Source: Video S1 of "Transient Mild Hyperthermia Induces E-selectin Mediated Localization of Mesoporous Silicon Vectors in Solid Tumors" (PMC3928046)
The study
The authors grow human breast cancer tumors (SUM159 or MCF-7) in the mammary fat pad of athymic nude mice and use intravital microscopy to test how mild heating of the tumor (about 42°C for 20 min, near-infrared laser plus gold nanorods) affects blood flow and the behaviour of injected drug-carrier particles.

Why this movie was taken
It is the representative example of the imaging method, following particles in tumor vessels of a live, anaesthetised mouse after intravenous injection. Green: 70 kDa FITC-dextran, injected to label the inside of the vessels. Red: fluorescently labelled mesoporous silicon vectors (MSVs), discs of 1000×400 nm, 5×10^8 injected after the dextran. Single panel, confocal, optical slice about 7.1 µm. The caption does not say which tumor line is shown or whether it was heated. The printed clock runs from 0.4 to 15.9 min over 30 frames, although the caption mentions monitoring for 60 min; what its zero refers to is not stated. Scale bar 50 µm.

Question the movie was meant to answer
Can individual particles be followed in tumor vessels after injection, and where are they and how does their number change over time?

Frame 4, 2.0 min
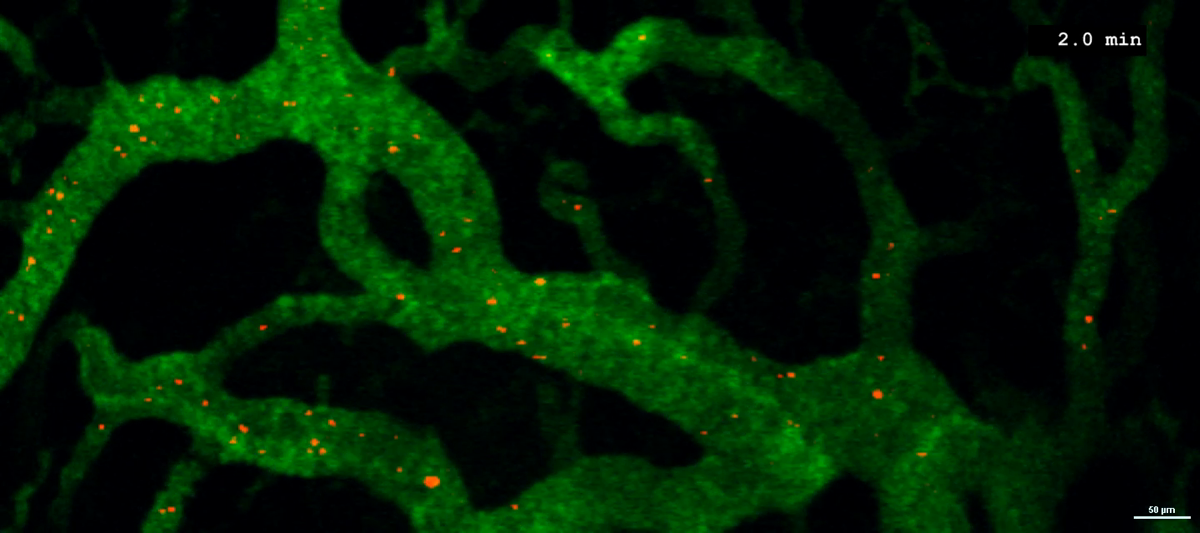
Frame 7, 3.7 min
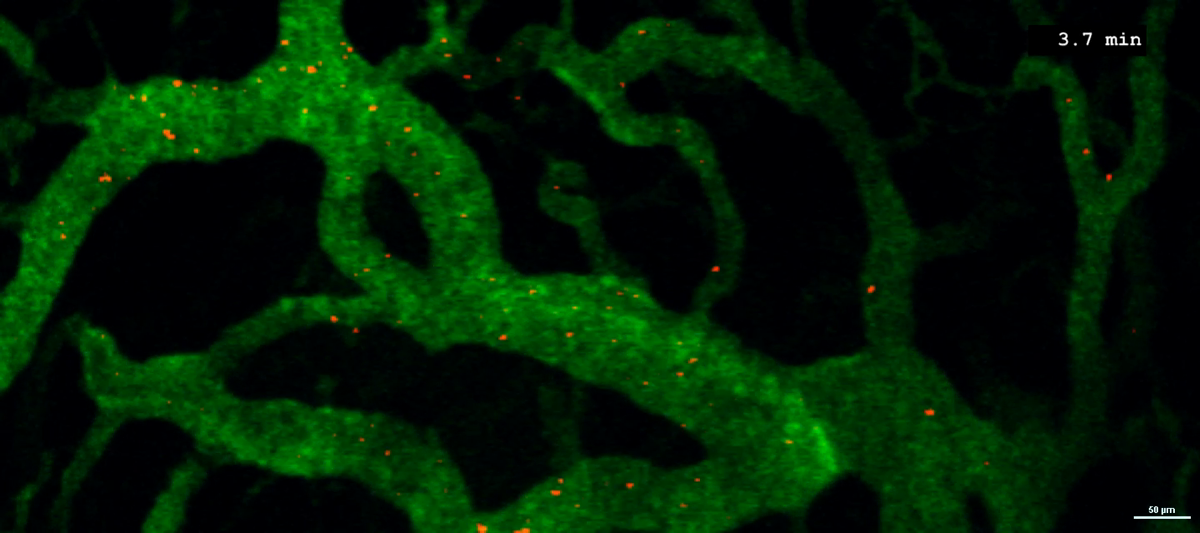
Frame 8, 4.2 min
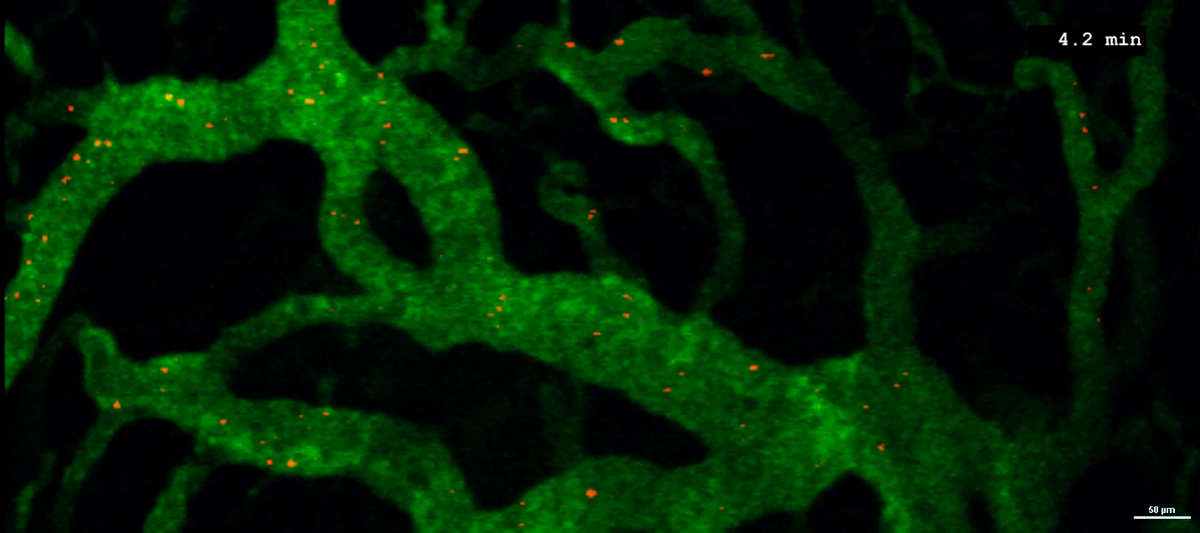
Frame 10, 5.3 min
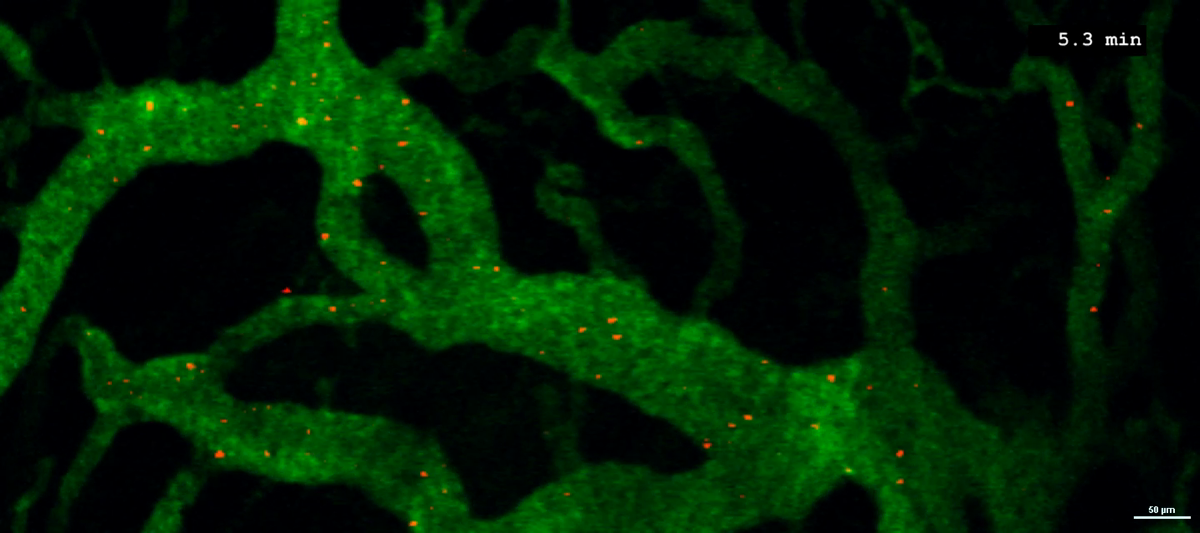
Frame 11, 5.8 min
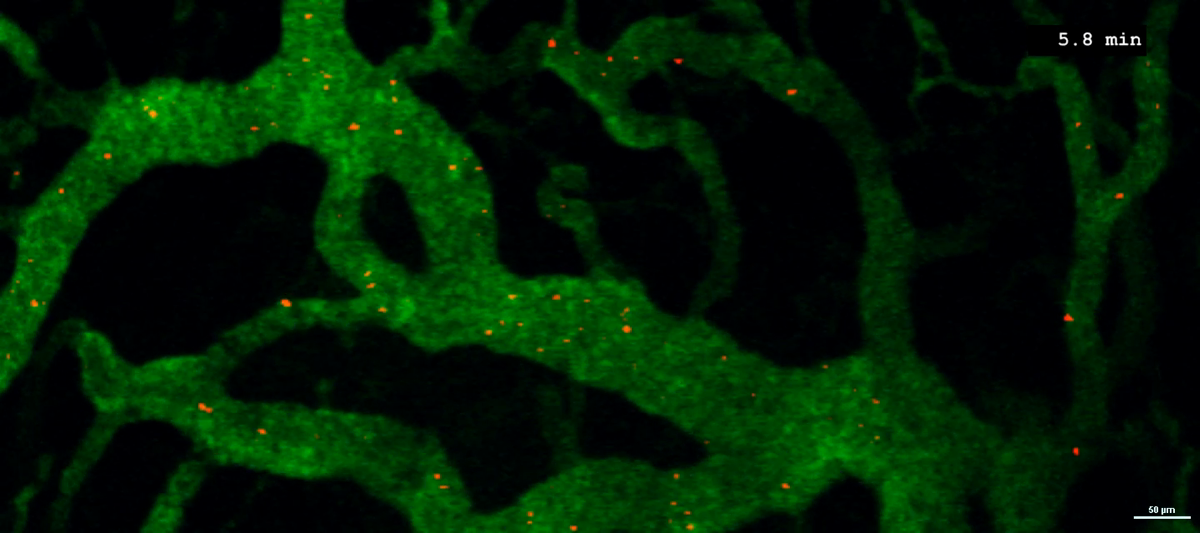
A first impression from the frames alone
The same few wall sites capture discs more than once. Seen: the hooked-branch site shows a small spot at 2.0-2.6 min, is empty or unclear at 3.1-5.3 min, then is occupied from 5.8 min to the end at the same place within a few µm. On the thin branch, the 'second disc' noted from 12.7 min lies where a spot sat at 5.8-6.4 min. The island tip has a spot at 8.0 min, none at that exact site in the next frames, then one in every frame from 11.2 min, about a minute earlier than the notes say. Inference: retention may depend on fixed traps in the vessel, such as low shear, a curved wall, adhesion molecules, a captured leukocyte or a micro-thrombus, and not only on the disc. The rival explanation is one disc leaving and re-entering the 7 µm slice.

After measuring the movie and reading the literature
Reappearing wall spots: one disc or several?
At two of nine long-occupied positions in a mouse tumor's vessels, and less surely at a third, a disc-like spot appears, vanishes and reappears, and the movie cannot tell one stuck disc going in and out of view from the same place catching a second disc.

The deciding test cannot be run: no z-stack or unclipped red signal exists, so one stuck disc cannot be told from two successive ones.

Most discs pass through and are seen once, but nine positions hold a stationary spot late in the movie. Five of the nine had an earlier visit and four had none. Three were named by the first reader as sites that filled, emptied and filled again.

That pattern is largely there. The hooked branch has a spot in frames 4-5 and again from 11, about 2 µm apart. The thin-branch wall has one in frames 11-12, 15-17, 19 and 24-30; the reader missed 15-17. The island tip has one in frame 15 and from 21 onward. Earlier visits exceed those at matched nearby positions for the hook (0 of 1252 controls as high) and thin branch (1.7%), but not clearly for the island (9%). These fractions are descriptive, since sites were preselected and frames are not independent. A passing disc suffices at the island.

Excess visits do not require a second disc. Weak red is clipped, the slice is 7 µm thick, and faint red is present in two of the five gap frames at the hook. The thin-branch wall edge and its spot shift together between frames 10 and 11. Three of five other resident spots have gaps too. Wall positions outside the resident sites show no long-lag excess return, on only 7 near pairs. In Video S2, the same vessels at 60 min, the hook has red in all five frames.

Several measurements oppose this reading. A neighbour in the same thin branch stays bright while the upper site is empty. The hook's green does not dip during its gap and falls only later, and local image similarity shows no dip. At 60 min the steadiest resident, another right-arm resident and the island tip are empty in all five frames, and the faint red at the thin-branch site is within background. Thin-branch flux and position also differ between visits.

I therefore put one disc going in and out of view at about 55%, recapture at 25% and chance at 20%, all as inference. Seen: reappearance at these positions in one field. Untested: whether discs differ, and any trap mechanism.

The paper reports wall-adherent discs by counts, with no single-site history in the parts read. Site-biased adhesion is known for cells. 'Repeat capture' is not established here and is more likely than not a sampling artefact.

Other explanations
Same wall site catching different discs, about 25% (hook and thin branch). For: visits exceed local controls; thin-branch flux differs between visits (about 11,000 in f11-12; 765-4,235 in f15-17; 1,207-8,622 in f24-30) and position differs by about 4.6 µm; no focus dip in the hook gap. Against: 4 of 9 resident positions had no earlier visit; one disc at changing depth gives the same values; no excess return at non-resident wall positions at long lag. Trap cause (low shear, adhesion molecule, leukocyte, micro-thrombus): untested, no label.

Chance passage before an unrelated capture, about 20% overall and leading for the island tip. For: island 0.093. Against: unusual for the hook and thin branch against controls.

Disc carried by a wall-attached or perivascular cell: low, within the recapture and one-disc shares. For: the f9-10 spot at the outer wall edge. Against: the imaged edge also moves; no cell label.

Whole-frame drift or repeated frames: rejected.

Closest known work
PMC3928046 (source, opened): nearest. Same movie and disc adhesion to tumor vessel walls at 60 min; counts only, no site re-occupancy.

PMC7928530 (opened): simulated tumor cells adhere more at microvascular bifurcations, citing in vivo work. Same: position-dependent adhesion. Different: cells, model, no successive capture at one site.

PMC10378177 (opened): ICAM-1 hot spots at vessel-associated macrophages favour neutrophil adhesion in inflamed gut. Same: local adhesive wall sites. Different: neutrophils, gut.

PMC5217161 (listing only, not opened): targeted particles in inflamed mesentery; site-level recapture not checked.

What would be new is successive capture of discs at one tumor-vessel site, which is not shown here. The title-and-abstract searches gave no such report; full texts were not searched.

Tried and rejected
Drift or spliced frames: none found. Uniform focus loss as sole cause: rejected, a neighbour in the same branch stays bright. Local green similarity as a focus measure: no dip in the gaps. Alternation of two thin-branch spots as a sign of depth swings: both often present together. S2 spot nearest the island as the same disc: rejected, about 50 px (44 µm) away. S2 as proof of long stay at the thin-branch upper site: rejected, within background. Off-wall spot in f9-10 as an extravascular disc: weakened by the moving wall edge.

